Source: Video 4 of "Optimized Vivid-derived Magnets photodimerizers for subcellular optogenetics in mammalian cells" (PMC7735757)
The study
The authors re-engineer Magnets, a pair of small fungal photoreceptor domains designed to bind each other under blue light, and test the new pair (eMagA and eMagB) in cultured mammalian cells.

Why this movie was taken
It tests the pair on lysosomes. A primary mouse hippocampal neuron, 14 days in vitro, expresses a lysosome-anchored bait (Lys-eMagA-EGFP), a soluble prey (eMagB-TagRFP-T) and a lysosome marker (Lamp1-iRFP). By its label, this single grey panel shows only the prey; bait and marker are not seen in the frames provided. Confocal, 37°C. The blue square is about 3 µm wide and probably marks the region given local blue light (in this experiment, local light was given as 200 ms pulses at 0.5 Hz). A white dot at top right of the last frame is not explained; it may mean light on. The printed clock runs from 0 to 98 s. Scale bar 5 µm.

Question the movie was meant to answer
Does the prey's distribution change with blue light, and if so where and when?

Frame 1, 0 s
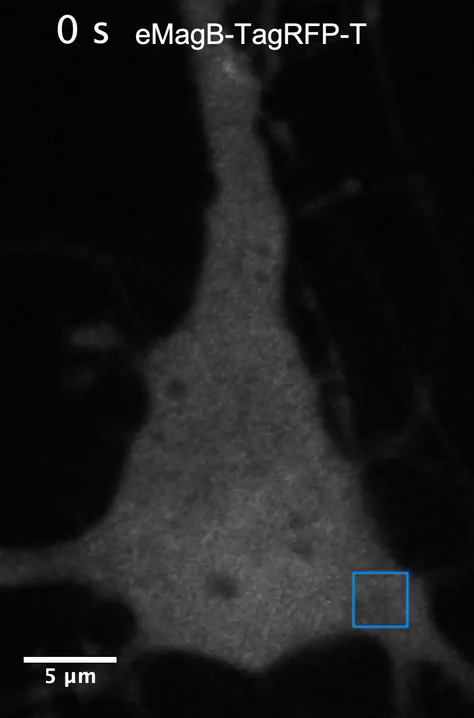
The neuron holds its soluble prey, eMagB-TagRFP-T, free in the cytosol, as expected if the Magnet pair is not binding in the dark. The prey fills the soma, the thick dendrite leaving it and the thinner processes at its base with an almost even, finely grained signal, and no set of bright rings or spots marks out lysosomes. A small brighter patch high in the thick dendrite is unexplained. A few round dark spots in the soma are places the prey cannot enter, probably organelles or vacuoles; the largest could instead be a nucleolus, since no nuclear border is clear.

The bait, not shown here, sits on the cytosolic face of lysosomes, the acidic degradative organelles that neurons keep in the soma and also carry along microtubules into dendrites. Each Magnet derives from Vivid, whose flavin forms a bond with a cysteine under blue light; the resulting shape change lets eMagA and eMagB pair, and the bond decays in the dark. Light should therefore make lysosomes capture prey that diffuses past.

The boxed region lies where a basal process leaves the soma, and prey there is still diffuse. The test is whether capture begins there, stays local, and reverses.

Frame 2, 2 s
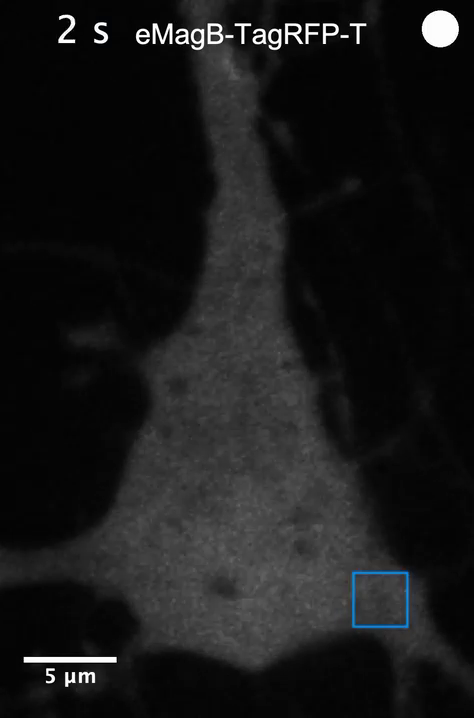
Light has probably just come on, since the white dot now appears, but the neuron's prey is still free: eMagB-TagRFP-T remains almost even through soma and dendrites, and no ring or spot stands out in the boxed process base. At most a pulse or so has been given. A protein of this size should cross 3 µm in well under a second, so delivery of prey is unlikely to be the limit. More likely, too few pairs have formed to show above the cytosolic pool.

Prey activated in the box can also diffuse away, whereas lit bait stays on its lysosome, so any local capture should depend mainly on the bait. The prey signal is slightly dimmer across the whole cell, which fits bleaching or a focus change better than capture.

The largest prey-free spot holds its place, while a smaller one beside it looks rounder and sharper, perhaps an organelle moving or a slight focus shift.

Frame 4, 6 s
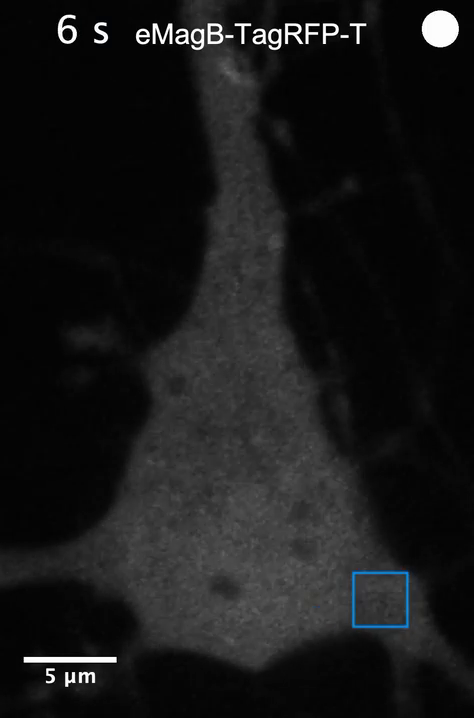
The neuron's prey is still essentially free about 4 s after the light-on dot appeared. eMagB-TagRFP-T fills the soma and dendrites almost evenly, and no bright ring or spot has formed in the boxed process base. Only two or three pulses have been given, so captured prey may still be too scarce to show over the free pool, or few bait-bearing lysosomes may lie in this plane.

Prey in the box is dimmer than at 0 s, but only because the whole cell has dimmed by about 13%. Relative to the soma the box is unchanged, so prey is neither gathered there nor lost. Dimming shared by the soma and dendrite fits loss of fluorescence during imaging.

High in the thick dendrite, the earlier bright patch now looks like an arc around a darker centre, and a small brighter spot appears at the dendrite's edge nearer the soma. Both lie at least 20 µm from the box. They could be early capture by stray light, but a moving organelle or focus shift is equally possible, and without the lysosome marker I would not call it capture.

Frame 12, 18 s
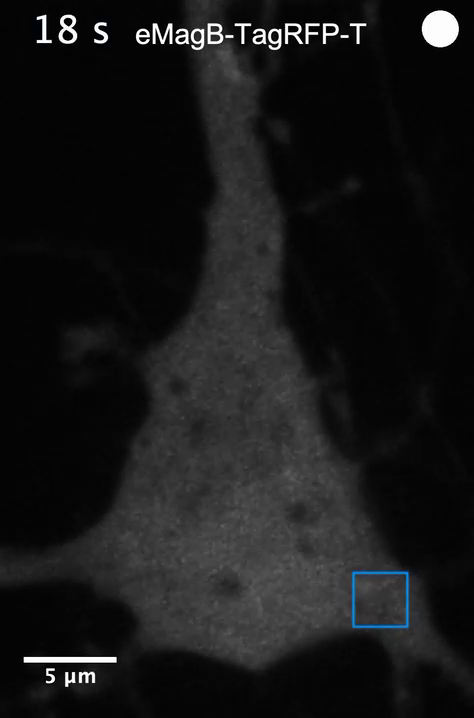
The neuron holds most of its prey free some 16 s after the light-on dot appeared, or about eight pulses, but a small store is beginning to build in the lit process base. In the soma-facing corner of the box eMagB-TagRFP-T rises gradually, first detectable at 10 to 12 s and about a tenth of the cytosolic level above its start by 14 to 18 s, while the far side of the box does not change. This is probably the first capture on a lit lysosome, though it is faint and no ring or compact spot is yet resolved. With diffusion this fast, a slow start would point to few activated pairs or few bait-bearing lysosomes in this plane.

Outside the box little accumulates. The spot at the dendrite's edge has gone and the arc higher up has faded to a weak patch, which weakens the idea of stray-light capture there. A brighter speck in the soma at 16 s has partly faded by 18 s.

Some small prey-free spots shift and sharpen, and one in the upper soma, barely visible at 0 s, is now about 1.5 µm wide. It could be an organelle entering the focal plane or one that is enlarging.

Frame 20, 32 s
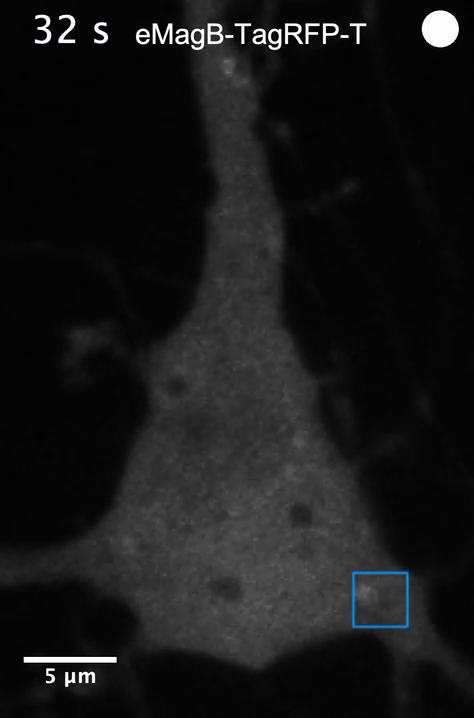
The lit process base now shows the best candidate yet for prey capture on a lysosome. eMagB-TagRFP-T forms a compact spot, just under 1 µm wide, on the soma-facing side of the box, where the faint store lay earlier. That store had strengthened by 20 to 24 s and weakened at 28 to 30 s, and the spot stands out at 32 s, about 15 pulses in. A step after a dip fits a lysosome already holding prey that moved back into focus, on top of slow pair formation. It is a slow start: in this study's ER experiment in a HeLa cell, the same prey rises in a similar box in the first lit frame and reaches half its final level in about 12 s.

The box is not unique, however. Prey has also gathered along the soma's edge, about 10 µm away, as much as in the box on average since 20 s, and flickers high in the thick dendrite, about 30 µm away, without a lasting gain. Scattered light reaching bait along the soma edge, or a local focus change, could explain the patch there. Most prey remains free, and persistence of the boxed spot is the next test.

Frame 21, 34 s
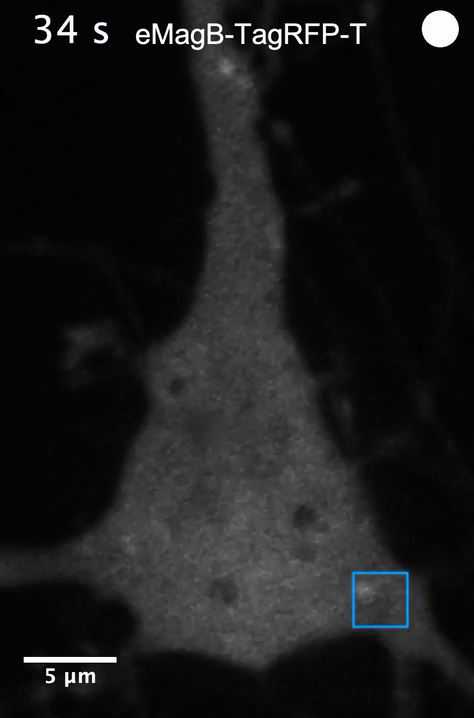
The boxed spot passes a first, short test: eMagB-TagRFP-T is still concentrated on the soma-facing side of the lit process base 2 s later, at almost the same place. The whole cell, including the dendrite, is about 14% brighter in this frame than before, so the spot's stronger look is not new capture; relative to free prey it is as concentrated as at 32 s. Freely diffusing prey would disperse from a patch this small in well under a second, so something is probably holding it. Capture by bait on a lysosome fits, and because Magnet pairs outlast the 2 s gap between pulses, prey could stay bound from one pulse to the next. A single further frame is still thin evidence, and the bulk of the prey remains free.

The patch along the soma's edge is weaker than at 30 s, while prey high in the dendrite stays visible, so accumulation is still not unique to the box.

A second prey-free spot has become clearer beside the smaller one in the soma, again suggesting organelle movement or a slight focus shift.

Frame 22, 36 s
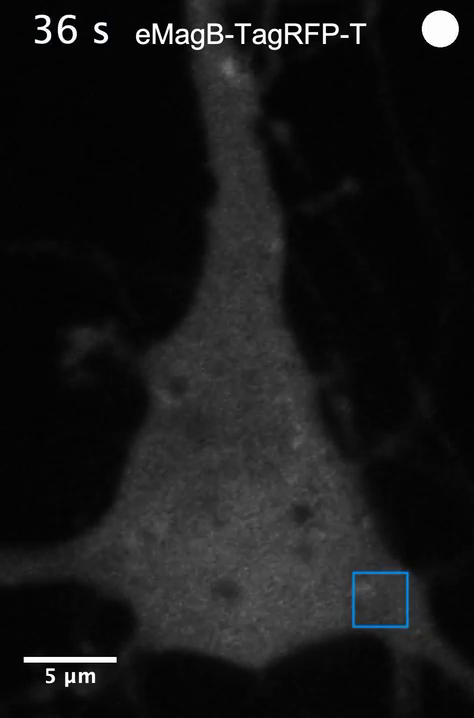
The neuron loses about half of the excess prey in the lit process base while the light-on dot is still showing, but not all of it. eMagB-TagRFP-T there drops to a fainter smear in nearly the same place, which still stands above its level before capture. The whole cell also returns from its brief brightening at 34 s, dimming by about 12%, so the spot's fall looks larger than it is. Unbinding is an unlikely cause of the rest: in this study's ER experiment, captured prey takes about 10 s in the dark to fall by half, and pulses are presumably continuing here. More likely, a lysosome carrying captured prey slid partly out of the thin confocal plane.

Prey stays concentrated high in the dendrite, and small patches brighten along the soma's edge about 10 µm from the box, and beside the upper prey-free spot. The lower prey-free spot of the soma pair stays faint, which fits organelles moving or a focus shift. Most prey is still free, and box-restricted capture is not yet shown.

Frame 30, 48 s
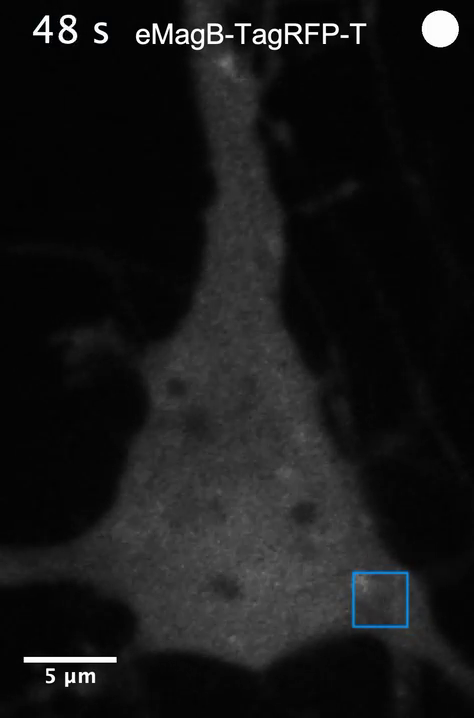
The lit process base keeps a small, fluctuating concentration of eMagB-TagRFP-T. Prey there recovers by 38 s, weakens at 40 s, and from 42 to 48 s stays as a patch in the soma-facing corner of the box, a fraction of a micrometre from the earlier spot. It never falls back to the level before capture. Free prey could not hold such a patch, so this supports capture on one or a few bait-bearing lysosomes that jostle in and out of focus. The rest of the box does not brighten, as expected if few lysosomes lie there in this plane.

Prey high in the dendrite also stays visible, shifting between spot and arc without a lasting gain. Along the soma's edge the patch fluctuates but remains throughout, on average about as far above its starting level as the boxed patch is. Accumulation is therefore not confined to the box: bait there may be catching scattered light, or organelles and depth may make the cytosol uneven. Most prey remains free after roughly 23 pulses.

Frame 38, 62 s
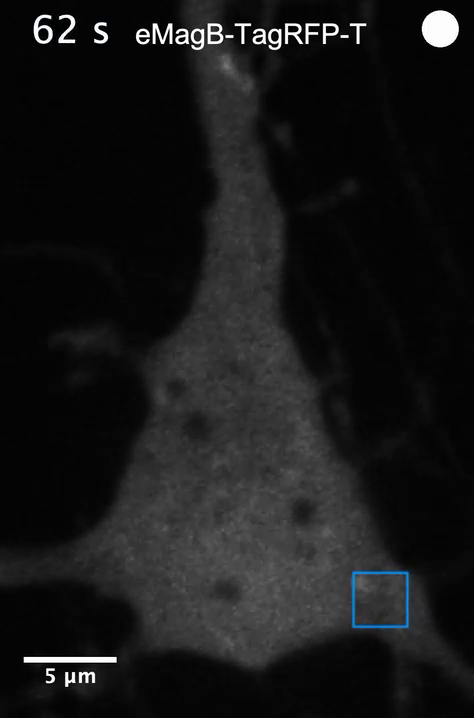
The lit process base keeps its small concentration of prey but adds little to it. eMagB-TagRFP-T stays in the soma-facing corner of the box throughout, varying in strength and slightly weaker and more diffuse at 62 s. Diffusion would erase a free patch, so the prey is probably bound, most simply to one or a few lysosomes whose lit bait captures and loses prey at similar rates, or is nearly full. Without the marker, this remains inference. Most prey is still free after about 30 pulses.

High in the dendrite, prey still concentrates and extends as a short arc by 62 s. A patch was already there at 0 s, so part of it may not depend on light. Prey along the soma's edge brightens repeatedly in the same zone from 50 to 60 s, then weakens. Capture confined to the box is still unproven.

In the upper soma, the prey-free body that has been deepening since the first seconds darkens further at 50 s and is about 2 µm wide, and a new one appears nearby at 60 to 62 s. They may be vacuoles swelling or organelles rising into the focal plane.

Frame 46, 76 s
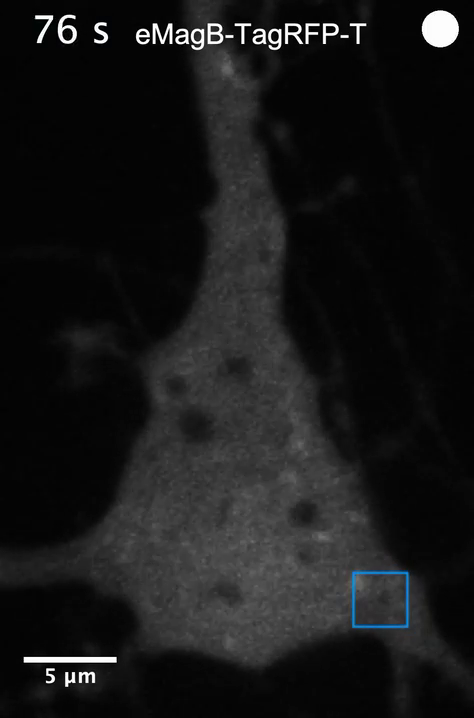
The lit process base holds its small store of prey without visibly enlarging it. eMagB-TagRFP-T stays in the soma-facing corner of the box, varying in strength and lying closer to the corner itself at 72 and 76 s. Its place has changed by no more than about 0.5 µm since 44 s, so the prey is probably still tethered, perhaps to a lysosome jostling through the focal plane. After roughly 37 pulses most prey remains free, as expected if the lit bait is scarce.

Outside the box, small prey spots recur along the same side of the soma, clearest at 66 and 76 s. One lies beside a prey-free spot only about 4 to 5 µm from the box. Lysosomes could have been lit by scattered light, or lit in the box and then moved, but I cannot follow any spot out of it. Prey high in the dendrite also persists, shrinking from an arc to a spot.

Two prey-free bodies in the upper soma keep getting darker, the newer one widening from about 1.1 to 1.9 µm. Other prey-free spots nearby do not change, so a shift of the whole cell through focus is unlikely; the bodies themselves are swelling or moving into the plane. Capture restricted to the box remains unproven.

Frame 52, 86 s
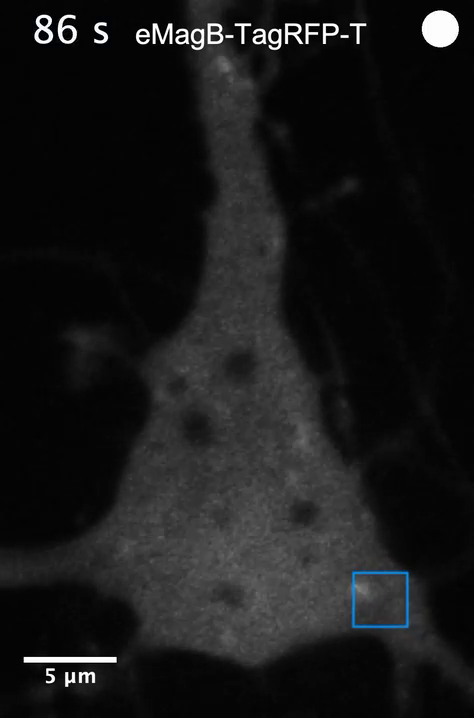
The lit process base still holds its bound-looking store of prey, and at 86 s that store is more compact and brighter than at 76 s. eMagB-TagRFP-T stays weak to moderate in the soma-facing corner of the box from 78 to 82 s, starts to recover at 84 s, then sharpens. After so long at a similar level, such a step more likely reflects a lysosome moving into focus than a burst of new pairing. Repeated return to one corner for over 40 s supports tethering, and the rest of the box stays dim. Most prey is still free after about 42 pulses.

The prey spot beside the prey-free spot near the box fades at 78 s but shows again, weakly, at 84 s. The patch along the soma's edge, about 10 µm away, is strong at 80 s and again at 84 to 86 s, and prey high in the dendrite persists. All three keep box-restricted capture unproven.

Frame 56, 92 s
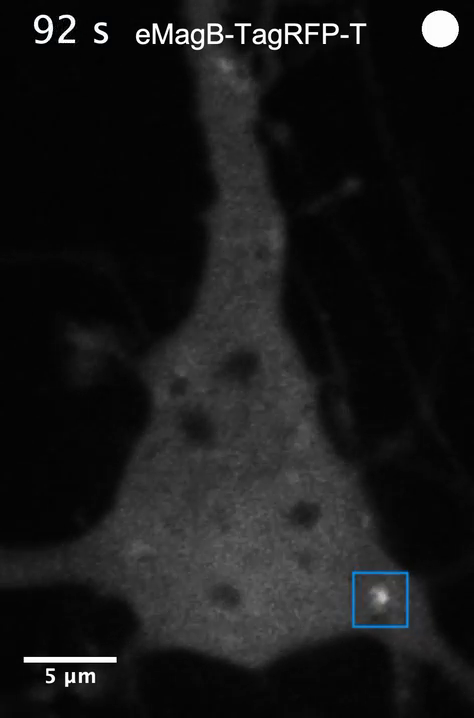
The lit process base now concentrates prey far more strongly than anywhere else in the neuron, the clearest sign yet of local capture. The eMagB-TagRFP-T patch leaves the soma-facing corner and travels inward across the box in successive frames, about 0.6 µm by 88 s, 0.4 µm by 90 s and 0.3 µm by 92 s. It is dim and broad at 88 s, then brightens strongly to a compact spot about 1 µm wide near the middle of the box. The intermediate positions favour one moving body, probably a lysosome, over a second one appearing, though the broad patch at 88 s could hold two.

The rise over two frames could be new pairing on bait now better placed in the light, or a loaded lysosome rising into the focal plane. Blue light may also make held prey itself brighter, because in other work blue-shifted excitation photoactivates TagRFP-T (PMC7160135). A whole-cell focus shift is unlikely, because most prey-free spots change little.

Outside the box, the soma-edge patch weakens, while the patch high in the dendrite, present before light, persists faintly. Most prey remains free, and without the marker the lysosome is inferred.

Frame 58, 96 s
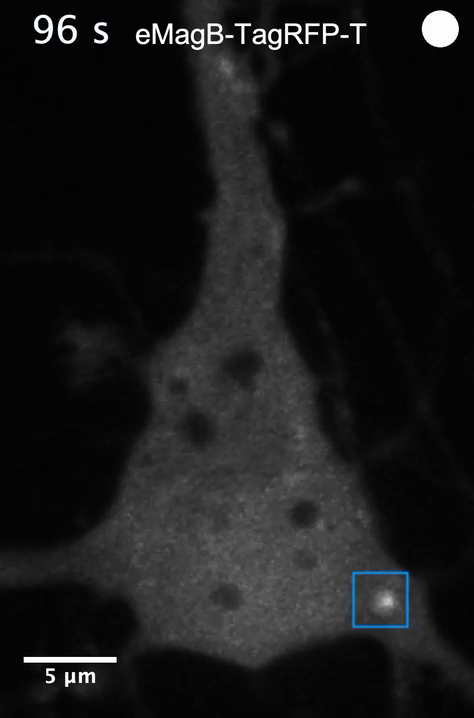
The lit process base keeps its bright store of prey, and that store behaves like cargo on a discrete, mobile body. From 92 to 96 s eMagB-TagRFP-T stays concentrated while its centre moves about 0.4 µm further from the soma-facing corner, becoming rounder with a soft rim. Freely diffusing prey could not move as a unit. A lysosome carrying lit bait fits well: the motion continues along the same path as before, about 1.6 µm in 10 s, and slows from roughly 0.3 to under 0.1 µm/s. Such a one-way path looks more directed than jostling in place, though it is slow beside the motor-driven runs of lysosomes in other work. A slow motor, a crowded cytoplasm or drag by a neighbouring organelle could each produce it.

The prey spot is strongest at 94 s and slightly softer at 96 s, so the rise has levelled off; saturation or a small change in depth could explain this.

Outside the box, the prey forms only faint soma-edge flecks and the old dendritic patch. Most remains free after about 47 pulses. Reversal in the dark is untested.

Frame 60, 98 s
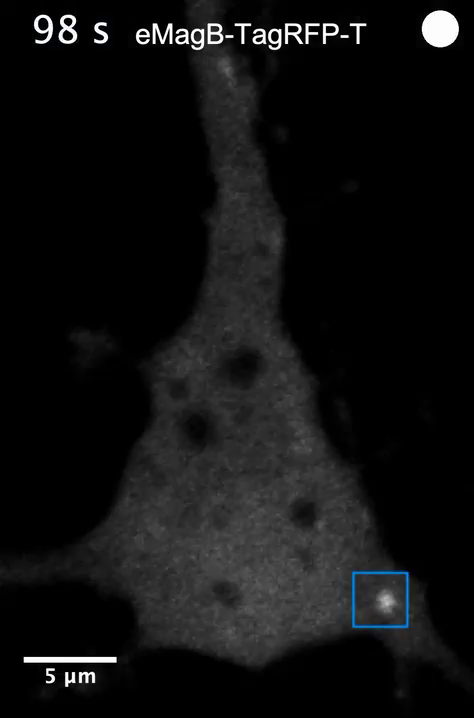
The lit process base holds its captured-looking prey to the end: the eMagB-TagRFP-T spot stays about as bright and in the same place, with a slightly lumpier outline. The movement seen up to 96 s has stopped, as when an organelle pauses or becomes tethered, and the lumps could be two touching lysosomes or noise.

Free prey looks dimmer across the soma and dendrites, and thin neighbouring processes nearly vanish, but the empty background turns fully black in the same frame. A similar amount is missing from dim and moderately bright regions, so the display's black level has changed; the free prey has not been drained, and the spot's greater contrast is not evidence of more binding.

Overall, prey did redistribute in the lit box: a weak, fluctuating store from about 10 to 12 s, clearer from 32 s and strong from 90 s, while most stayed free. The soma-edge flecks and old dendritic patch remain faint, so strong accumulation is confined to the box. Lysosomal identity is unconfirmed here, and with the dot still on, reversal is untested.

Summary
The neuron makes a soluble prey, eMagB-TagRFP-T, and a bait on the cytosolic face of its lysosomes. Blue light should let the two Magnets pair, so lit lysosomes capture prey diffusing past, and pairs should separate slowly in the dark.

At 0 s the prey fills soma and dendrites almost evenly, apart from prey-free spots and a small patch high in the thick dendrite. The dot appears at 2 s; in two other movies of this study prey gathers only while the same dot shows and disperses after it goes, so it means light on. A faint store of prey builds in the soma-facing corner of the boxed process base from 10 to 12 s. A spot stands out at 32 to 34 s, loses about half its excess at 36 s, and the store then varies until 86 s without returning to its starting level. From 86 to 96 s the patch moves about 1.6 µm across the box, slowing as it goes, and from 90 s it becomes a much brighter spot, about 1 µm wide, that remains at 98 s. Such a patch of free prey would disperse, so the prey is probably tethered, most simply to one or a few lysosomes. Most prey stays free.

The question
Yes, the prey's distribution changes after the light comes on, and the strong change is inside the box. The 0 s frame shows no concentration there, 18 s a faint one, 48 and 86 s a small store in the corner, and 98 s a spot brighter than anything else in the neuron.

The movie answers the question partly. Strong accumulation is clearly in the box, but weak accumulation is not confined to it: until 86 s, prey along the soma's edge gains about as much as the boxed corner. A patch high in the dendrite was present before light and shows no lasting gain. Timing is only approximate, because the early store fluctuates and the late jump could be a loaded lysosome entering focus, new pairing, or photoactivation of held TagRFP-T by blue light, as seen in other work (PMC7160135). Bait and marker are unseen, no unlit or bait-free control is shown, and reversal is untested. The general dimming at 98 s is a display change.

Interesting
1. The neuron gains prey-free bodies in the soma. One in the upper soma is undetected at 0 s, about 1.5 µm wide by 18 s, 2 µm by 48 s and 2.3 µm at 98 s; a second appears at about 60 s and reaches 2.4 µm; a third, nearer the box, goes from about 1 to 1.9 µm. Three other prey-free spots do not grow, so a whole-cell focus shift is unlikely. They could be swelling or fusing vacuoles, perhaps from light stress, or organelles rising into focus. That their profiles widen is clear; true growth is a guess. Z-stacks with a fluid-phase or endolysosomal dye, with and without blue light, would separate these.

2. Prey gathers along one soma edge about 10 µm from the box from about 20 s, fluctuating but lasting, as at 48 and 86 s. Organelles there may capture prey through scattered light, or the cytoplasm there may be uneven. That it brightens is fairly certain; the cause is not. Imaging the lysosome marker together with a prey that cannot bind would test this.

3. The captured-looking prey moves one way across the box from 86 to 96 s, slowing from about 0.3 to under 0.1 µm/s, and brightens on the way. One moving lysosome is likely, with moderate confidence; two lysosomes are possible. Fast volumetric imaging of bait, prey and marker, with and without microtubule depolymerisation, would distinguish arrival from new binding.

